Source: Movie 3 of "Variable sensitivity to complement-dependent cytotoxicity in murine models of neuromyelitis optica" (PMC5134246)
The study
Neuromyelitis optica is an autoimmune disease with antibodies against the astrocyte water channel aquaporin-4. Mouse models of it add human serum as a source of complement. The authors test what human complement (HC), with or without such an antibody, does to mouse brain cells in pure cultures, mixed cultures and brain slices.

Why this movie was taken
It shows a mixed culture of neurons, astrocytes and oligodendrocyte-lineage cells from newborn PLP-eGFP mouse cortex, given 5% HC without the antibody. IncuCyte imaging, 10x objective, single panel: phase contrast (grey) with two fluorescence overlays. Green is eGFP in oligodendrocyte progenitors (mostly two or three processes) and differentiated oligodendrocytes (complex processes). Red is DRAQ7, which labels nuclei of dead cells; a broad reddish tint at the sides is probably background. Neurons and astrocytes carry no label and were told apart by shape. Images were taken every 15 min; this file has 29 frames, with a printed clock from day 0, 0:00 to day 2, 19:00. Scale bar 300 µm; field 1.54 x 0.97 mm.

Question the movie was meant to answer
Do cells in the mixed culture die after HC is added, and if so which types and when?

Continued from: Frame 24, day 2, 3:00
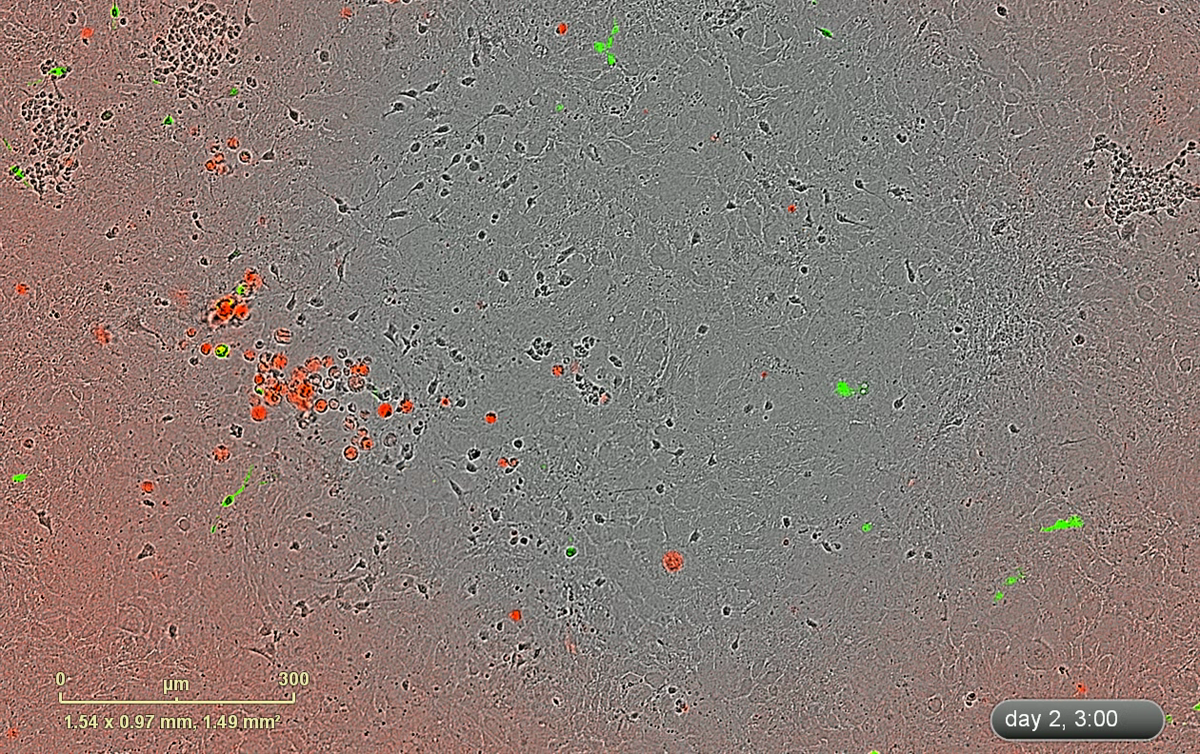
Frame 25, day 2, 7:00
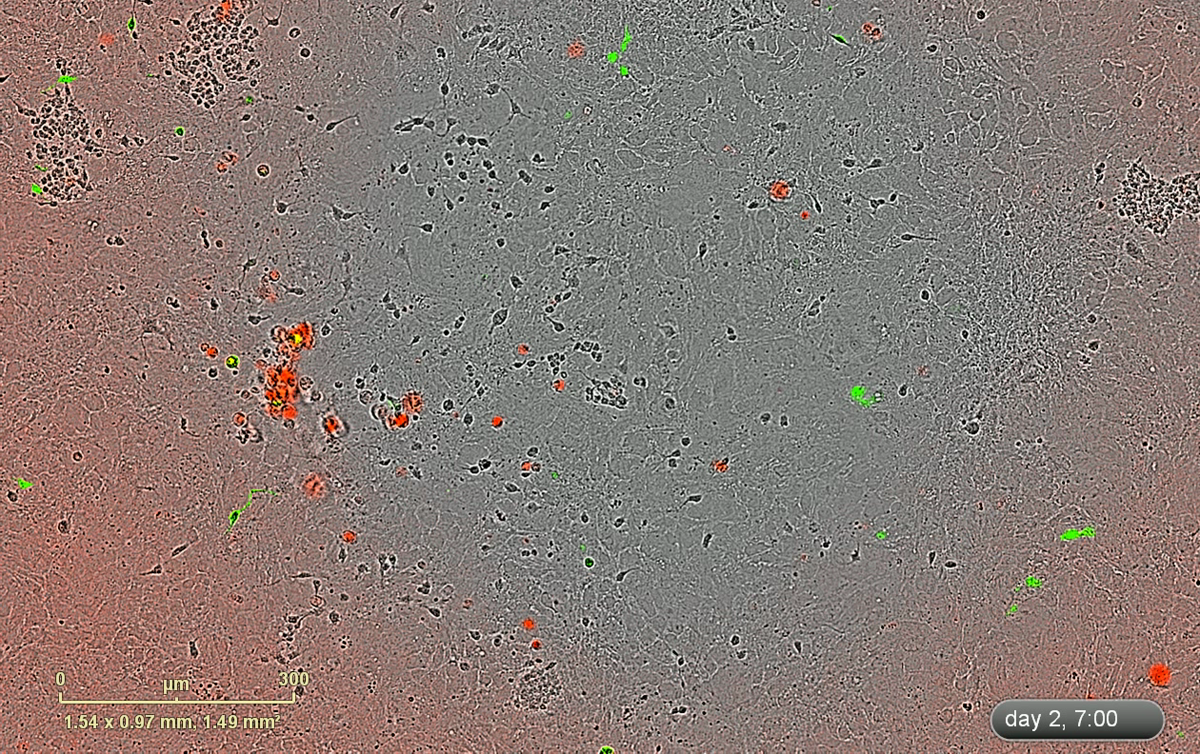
Living round cells have formed or settled as a new clump after 55 hours in HC, while dead material packs together and membrane failure shows no rise. Below the central neurons, near the lower edge, a tight DRAQ7-negative clump about 65–70 µm across lies where only scattered cells were visible four hours earlier. So sudden an appearance suggests a floating aggregate that landed, though rapid gathering of nearby cells is possible.

Beside the neurons, the eGFP-containing pile and the group of DRAQ7-positive bodies have joined into one denser aggregate, with fewer stained bodies around it. The small central clump of round cells has almost lost its DRAQ7 spots, which favours settled corpses over deaths within it. The far-right remnant still excludes the dye.

Measured against fixed neighbours, the lower-left eGFP cell has lengthened its main process and bent its far part sharply, as a progenitor does when its tip explores a new direction. The two lower-right eGFP pieces are farther apart and both stay bright, which argues against fragmentation. The triangular upper-left cell has rounded up without DRAQ7, before division, detachment or injury. Many neuron-like cells exclude the dye, and the astrocyte sheet remains continuous.

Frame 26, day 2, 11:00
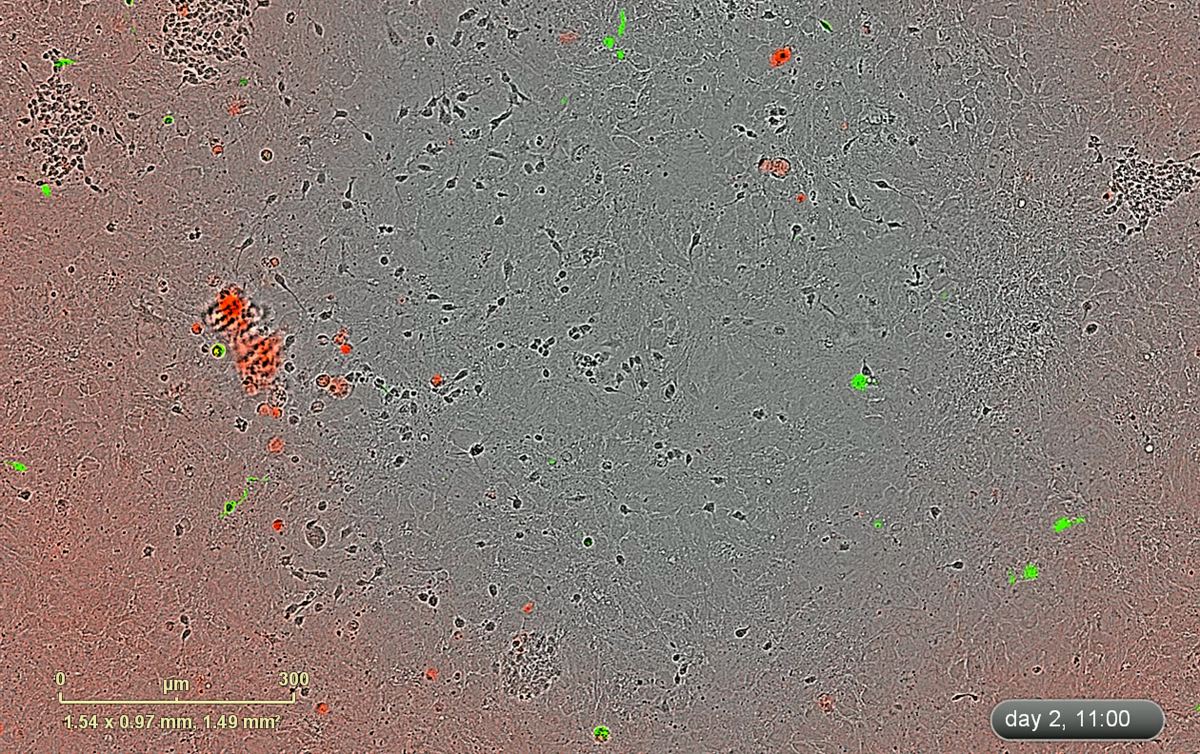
Dead material is shifting across the culture while the living cells hold steady after 59 hours in HC. The aggregate beside the neurons has moved away from them, measured against fixed neighbours, and spread into a blurred two-part mass, as a loosely attached pile standing above the focal plane would. Its eGFP spots are no longer visible, which defocus alone could explain. Isolated DRAQ7-positive bodies are fewer around the central neurons, and the large granular ones have again changed places, so membrane failure shows no rise.

The new clump near the lower edge has widened to about 80 µm and stays almost DRAQ7-negative, as living cells would when they attach and spread, or when neighbours join.

The lower-left eGFP cell has kept its bent process for four hours, so this extension is more lasting than the earlier ones. The two lower-right eGFP pieces have drawn closer again, so one cell reshaping fits as well as two cells. A large oval, DRAQ7-negative cell now stands out below the neurons, perhaps a phagocyte or a swollen cell. Many neuron-like cells exclude DRAQ7, and the astrocyte sheet remains continuous.

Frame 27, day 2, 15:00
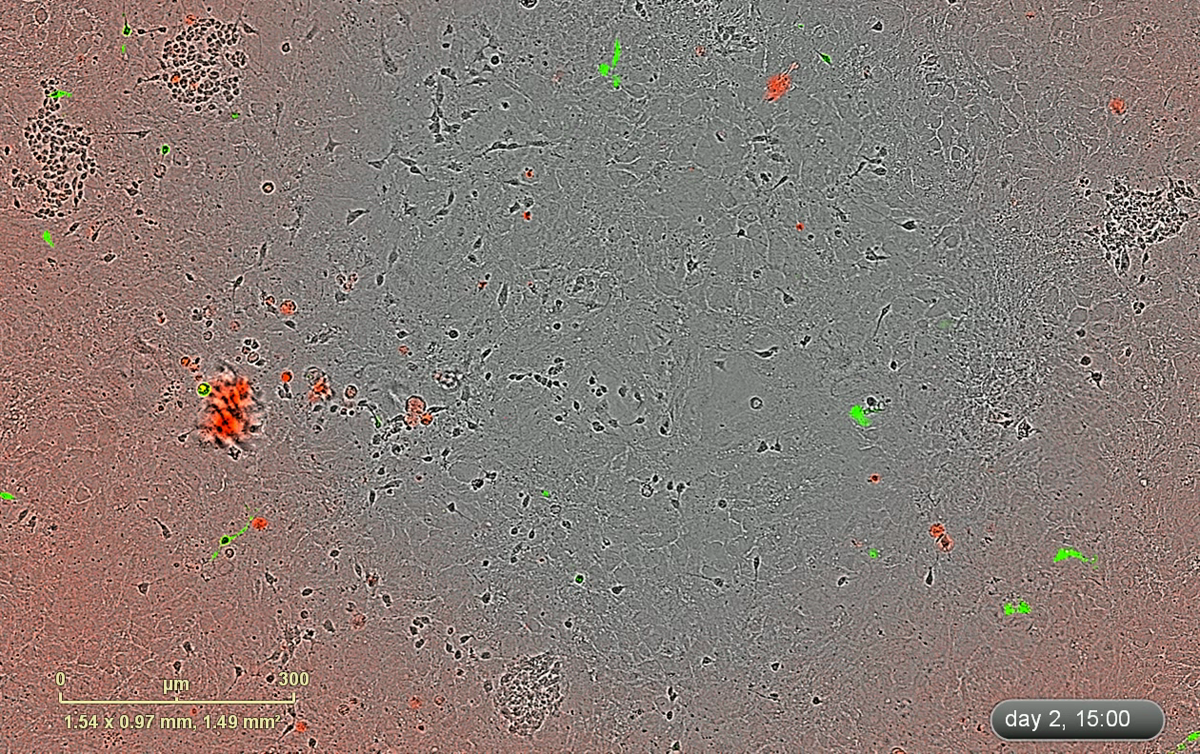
Dead material is compacting again after 63 hours in HC, while the living cells keep remodelling and membrane failure shows no clear rise. Measured against fixed neighbours, because the field shifted, the two-part DRAQ7 aggregate has contracted into one denser, still blurred pile, so it remains loosely held in the dish. Round, mostly unstained cells have gathered near it; these could be living cells that have detached or corpses with degraded DNA.

The DRAQ7-negative clump near the lower edge has spread further, to about 90 µm, which supports living, adhesive cells.

The granular DRAQ7-positive body near the upper edge has kept its place but become ragged and spread, which hints at an attached phagocyte holding stained debris.

The lower-left eGFP cell has withdrawn the bent tip of its process and extended a short one opposite, with its soma nearly still. A progenitor beside the left clump has moved about 20 µm away from it, probably by crawling. Many neuron-like cells still exclude DRAQ7, and the astrocyte sheet remains continuous.

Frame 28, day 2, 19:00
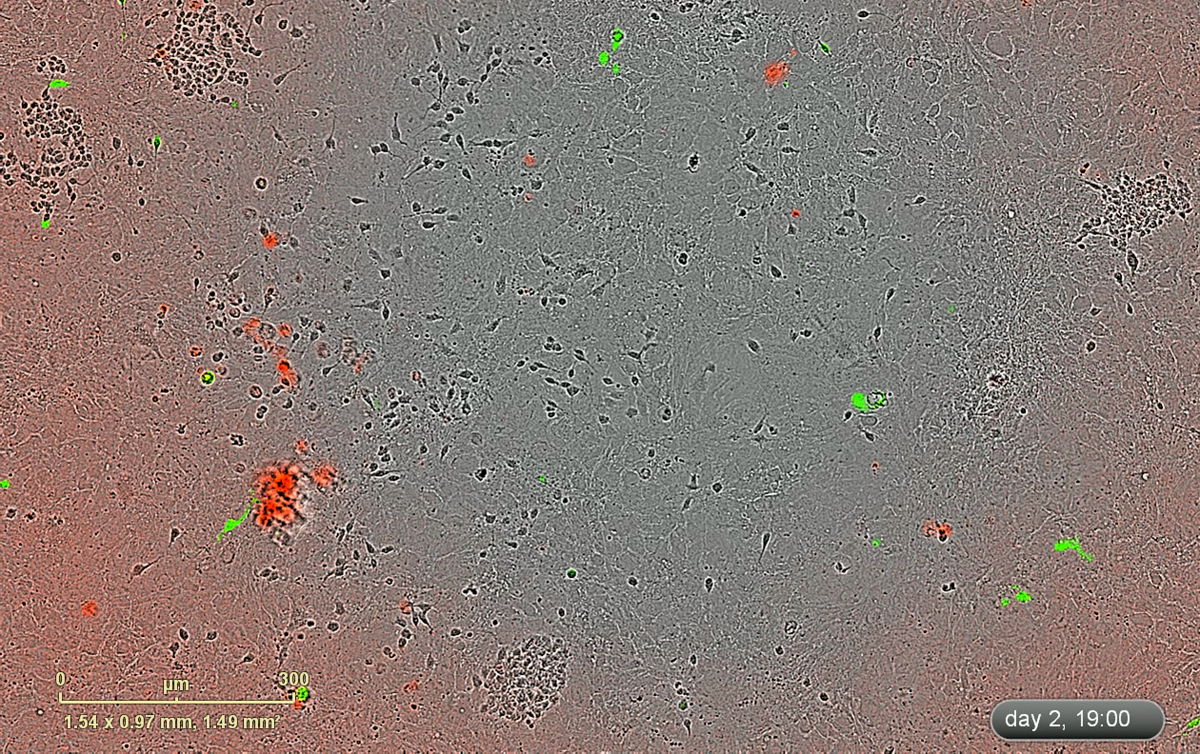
After 67 hours in HC, the surviving culture still shows no second wave of membrane failure. The large DRAQ7 aggregate has slid about 140 µm past fixed neighbours and now abuts the lower-left progenitor, so it is a loose pile, not a site of local killing. The round body with eGFP and DRAQ7 that lay beside it stayed behind, so it was never bound to the pile. The progenitor keeps bright eGFP, a fuller soma and a process reaching the pile's edge, which argues against lysis.

The upper-left eGFP cell that had rounded up is longer again with a short process, so its rounding was reversible. Right of centre, a round body beside the bright eGFP cell now has an eGFP rim, perhaps a wrapping process or a rounded eGFP cell. In the upper-edge eGFP group, the long arm has shortened and rounded at its tip, while the two lower parts were already compact. The clump near the lower edge has reached about 110 µm, still without DRAQ7.

Many neuron-like cells still exclude DRAQ7, and the astrocyte sheet remains continuous. Killing was therefore mainly early and selective, probably of neurons, with some eGFP cells lost; this movie alone cannot prove that complement caused it.

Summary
In this newborn mouse cortical culture, neurons and oligodendrocyte-lineage cells live over an astrocyte sheet. Complement can kill by assembling C5b-9 pores, which surface regulators such as CD59 oppose. At 0:00 DRAQ7 marked only a handful of nuclei. Within an hour about a hundred were stained, mostly in small, compact, probably neuronal cells, some swelling as they lysed, while unstained phase-dark bodies fell by about 30%. One branched eGFP cell took up DRAQ7 at 15 minutes and was gone by 30. Outside the far-right clump of round cells, staining then rose slowly, to about 130 nuclei at 2:15 and 160 at 15:00. In the clump, the stained share rose from about a seventh at 1:00 to half at 2:15 and nine tenths at 7:00; the cells stained in place and then left, so the unstained group seen there on day 2 is a remnant, perhaps with newcomers.

After that, dead material drifted, aggregated and was largely cleared, and I saw no second broad wave of membrane failure up to day 2, 19:00. The area filled by eGFP fell by more than half by 7:00, through losses and shrinkage. Surviving eGFP cells, probably progenitors, withdrew and regrew processes and sometimes appeared to crawl. Many neuron-like cells excluded DRAQ7, DRAQ7-negative clumps of round cells grew, and the astrocyte sheet stayed continuous.

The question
Cells do die after HC is added. The attached cells die mainly within the first one to two hours (0:00 to 2:15), and the clump over about seven. Probable neurons account for most losses, together with some eGFP cells. Many neuron-like cells and several eGFP cells survive to day 2, 19:00, and astrocytes show no clear death. In the companion movie with the aquaporin-4 antibody plus HC, stained nuclei are roughly two to three times as dense at 1:00. In the companion pure cultures of oligodendrocytes or their progenitors with HC, cells round up and take up DRAQ7 over several hours, so that lineage is sensitive to HC.

The movie answers partly. The timing is clear, but the cell types are less so: neurons are unlabelled, the stained nuclei are similar in size to those in the antibody movie, corpses drift onto living cells, and an eGFP cell can vanish by lysis, detachment or leaving the field. Without an untreated or heat-inactivated serum control here, complement is a plausible cause but not proven.

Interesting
First, the rapid killing stopped while many similar-looking cells survived. They may carry more regulators or repair pores, or complement activity may have run down. The plateau is fairly certain, its cause unknown. Adding fresh HC at 24 hours, measuring residual complement activity, and staining for C5b-9 and CD59 would separate these.

Second, clumps of round cells excluding DRAQ7 grew at the upper left, from about 40–60 µm at 3:00 to 85–105 µm at day 1, 3:00 and over 120 µm at the end. Another was first seen near the lower edge at day 2, 7:00 and widened from about 70 to 110 µm by 19:00. Neurons or progenitors may be aggregating, or floating clusters may be landing and spreading; growth this fast is hard to explain by division alone. I am confident of the clumps, not of their identity. Neuronal and progenitor markers, an EdU pulse, and an untreated control would help.

Third, large granular DRAQ7-positive bodies changed places, and one near the upper edge became ragged and spread. They could be microglia carrying corpses, but drifting debris fits too, so confidence is low. Iba1 staining, a live microglial reporter with frequent imaging, or microglial depletion would test this.

